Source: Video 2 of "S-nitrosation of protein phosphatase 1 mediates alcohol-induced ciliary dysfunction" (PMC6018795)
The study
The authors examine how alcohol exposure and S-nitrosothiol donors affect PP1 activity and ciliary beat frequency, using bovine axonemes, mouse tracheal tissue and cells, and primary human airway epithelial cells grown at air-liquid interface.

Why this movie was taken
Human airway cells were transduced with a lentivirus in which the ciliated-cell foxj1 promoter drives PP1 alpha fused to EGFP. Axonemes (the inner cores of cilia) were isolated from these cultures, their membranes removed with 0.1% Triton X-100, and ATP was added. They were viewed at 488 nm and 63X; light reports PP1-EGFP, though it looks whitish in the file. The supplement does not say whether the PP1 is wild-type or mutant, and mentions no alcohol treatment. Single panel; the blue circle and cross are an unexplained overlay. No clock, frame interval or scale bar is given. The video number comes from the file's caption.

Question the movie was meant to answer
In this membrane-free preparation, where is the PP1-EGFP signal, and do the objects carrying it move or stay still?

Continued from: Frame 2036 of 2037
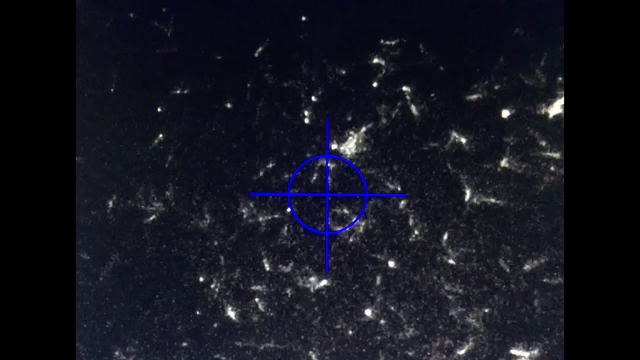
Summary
Motile airway axonemes bend when dynein arms burn ATP to slide neighbouring doublet microtubules, while scaffold-anchored kinases and phosphatases tune the beat. Here Triton has removed the membrane, so PP1-EGFP that remains is probably bound to the scaffold. Timing is by frame number only.

At frame 1 grain nearly hides the signal. From frame 66, PP1-EGFP marks discrete rods and clumps, and it does so again as the stage visits other regions (about frames 441, 1101, 1216, 1356 and 1761–2036). Rods fade and return at their old sites (356–416, 441–696, 856–1081, 1216–1226), which fits focus and exposure changes better than PP1 release. A slower fade at 1226–1336 affects rods and bright bodies alike, so photobleaching or exposure is likelier than release.

Most axonemes stay anchored and still. A few switch back and forth between two shapes in a regular rhythm beside steady neighbours (101–356, 857–937, 1226–1336, 1450–1726 and 1849–2036). These are probably axonemes fixed at one end and beating with the added ATP.

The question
Largely answered. Location is clear at the level of whole objects: PP1-EGFP is on rod-like pieces, probably single or clumped axonemes, with little evident in the surrounding buffer (frames 101, 441, 1226, 2016). The light cannot place PP1 along or inside an axoneme, and without an EGFP-only control, binding through PP1 itself is inferred.

Most of these objects stay still, and their shared shifts come from the stage or recording. A minority move in place. The clearest, at 1849–2036, alternates between an arch and a slanted bar about every 17 frames for some ten cycles. Others repeat about every 8 to 14 frames, at different paces within one patch, so shared vibration, focus or exposure cannot explain them, and thermal motion should not keep time. ATP-driven beating is the likeliest cause. Sparse sampling may disguise the true rates, and there is no ATP-free control, so ATP dependence is not shown.

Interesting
First, still and rhythmically swinging axonemes lie side by side (1226–1336, 1450–1726, 1849–2036). They may differ in attachment, damage or dynein activation; in isolated mouse tracheal cilia, too, only a few reactivate with ATP [PMC11312401]. Confidence is high for repeated movement in a few pieces and moderate that dynein drives it. Fast, fixed-focus imaging with and without ATP, or with a dynein inhibitor, would test this and give true beat rates.

Second, some rods look beaded or unevenly bright (frame 101), so PP1 may be concentrated at particular sites along the axoneme. Confidence is low, because grain and overlap give the same look. Super-resolution imaging with tubulin, central-pair and tip markers, or immunogold electron microscopy, would test it.

Third, intensely bright round bodies accompany the axonemes (441, about 1216–1336). They could be cell or nuclear fragments rich in PP1, which is enriched in the nucleus in some other cells [PMC3792071], or overexpressed fusion protein in aggregates. Their presence is certain and their identity is not. DNA and membrane stains, plus untransduced and EGFP-only preparations, would distinguish these from autofluorescent debris.

